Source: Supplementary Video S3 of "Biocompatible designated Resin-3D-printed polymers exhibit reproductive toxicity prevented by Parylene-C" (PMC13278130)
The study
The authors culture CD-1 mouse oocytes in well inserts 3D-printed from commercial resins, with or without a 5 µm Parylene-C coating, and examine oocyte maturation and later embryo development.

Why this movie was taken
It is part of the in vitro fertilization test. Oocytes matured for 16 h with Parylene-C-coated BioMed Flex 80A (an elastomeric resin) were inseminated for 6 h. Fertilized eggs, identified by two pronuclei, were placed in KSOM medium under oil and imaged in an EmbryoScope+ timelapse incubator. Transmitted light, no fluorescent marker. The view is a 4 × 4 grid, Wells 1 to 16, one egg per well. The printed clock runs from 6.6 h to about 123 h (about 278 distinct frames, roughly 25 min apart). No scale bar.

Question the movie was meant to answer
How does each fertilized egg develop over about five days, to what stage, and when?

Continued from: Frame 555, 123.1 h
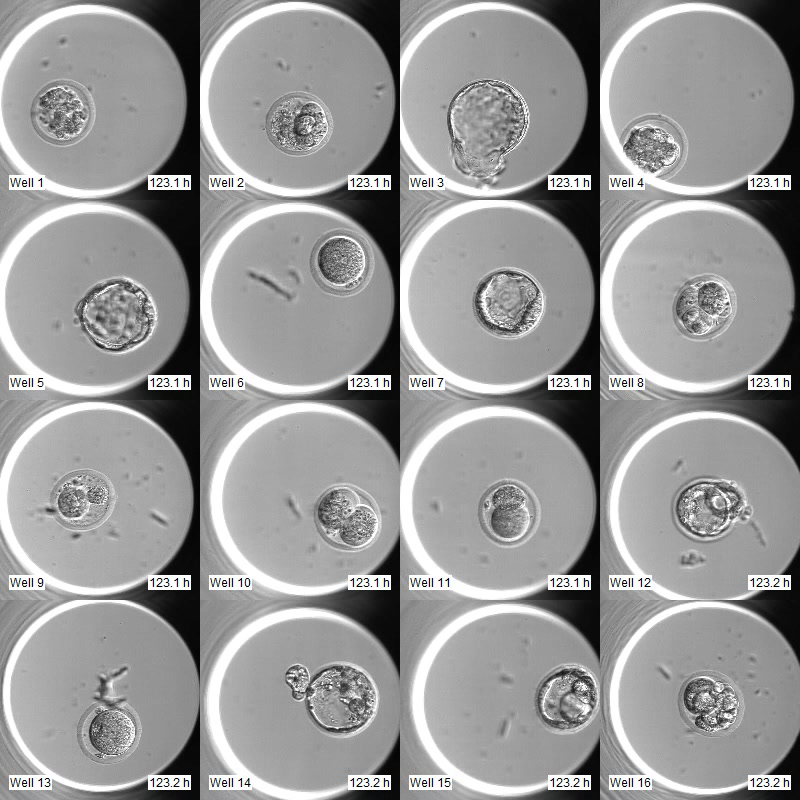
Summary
Each zygote had to divide on stored maternal products, switch to its own genome, then build a fluid-pumping epithelium. All sixteen were single cells at 6.6 h. Fourteen cleaved between about 16 and 25 h; Well 6 appeared to pass through mitosis without dividing, and Well 9 waited until about 51 h. After a long interphase, the second cleavage began by about 40 h; in mouse this step depends on embryonic transcription, which the movie cannot show. By 58.2 h dividing embryos had separated from stalled ones, and Well 13's two blastomeres had fused. Several compacted from about 66 to 74 h, consistent with E-cadherin adhesion and cortical tension. Well 14 cavitated by 76.1 h, Well 12 by about 91 h, Well 3 at about 99 h, Wells 4 and 5 by about 103 h, Well 7 by about 106 h, and probably Well 15 by about 108 h. Repeated collapse and refilling suggests trophectoderm that leaks or contracts, reseals and keeps pumping. Pressure then pushed Well 12 through its zona by 117.2 h and Well 3 at about 123 h. Arrested embryos stayed small, and some became granular.

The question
Six of sixteen embryos reached a clear blastocyst (Wells 3, 4, 5, 7, 12, 14), with Well 15 a probable seventh. Wells 3 and 12 were hatching; Well 5 had stretched its zona thin. Well 4 had collapsed by the end. Well 1 compacted, then fell apart without a clear cavity. Wells 8 and 16 passed two cells but stalled with a few large cells, and 16 finally fragmented. Wells 2, 10 and 11 stalled at two cells. Well 9 cleaved late and unequally, Well 6 never cleaved, and Well 13 fused back to one sphere. The movie answers partly, because overlap obscures cell counts and exact timing. In the companion movies, all sixteen embryos in S1 (eggs matured in vivo) appear to form blastocysts, against about nine of sixteen in S2 (matured in vitro without resin, by file order). One movie per condition, with uncertain labels, cannot show a resin or coating effect.

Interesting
1. Wells 6 and 13 both end as one large cell, by different routes. Well 6 lost its nuclear bodies at about 19 h and re-formed several without a furrow. Well 13 had two blastomeres until the boundary between them withdrew from one edge at about 48.5 to 50 h. Either would leave a tetraploid or multinucleate cell. I am confident of the fusion, less so of Well 6's failed cytokinesis. Membrane and histone reporters, or a final DNA stain, would test both.

2. Wells 12 and 14 extrude vesicles outside the zona well before hatching, and Well 14 keeps its vesicles to the end. Similar vesicles appear in both companion movies, so they do not require the resin. Pressure through sperm-entry breaches is plausible, since mouse embryos can leak and begin hatching there [PMC5911372], but the cause is a guess. Zona imaging, CDX2 and nuclear staining would help.

3. Well 15 keeps two large undivided cells, yet the smaller cells beside them form a cavity that opens, collapses and refills from about 108 h. Part of an embryo may thus build a working epithelium while other blastomeres stall. Confidence is moderate, because a clear swollen body also appears inside. Cell counts, CDX2, ZO-1 and a viability dye, plus ouabain to block pumping, would test it.

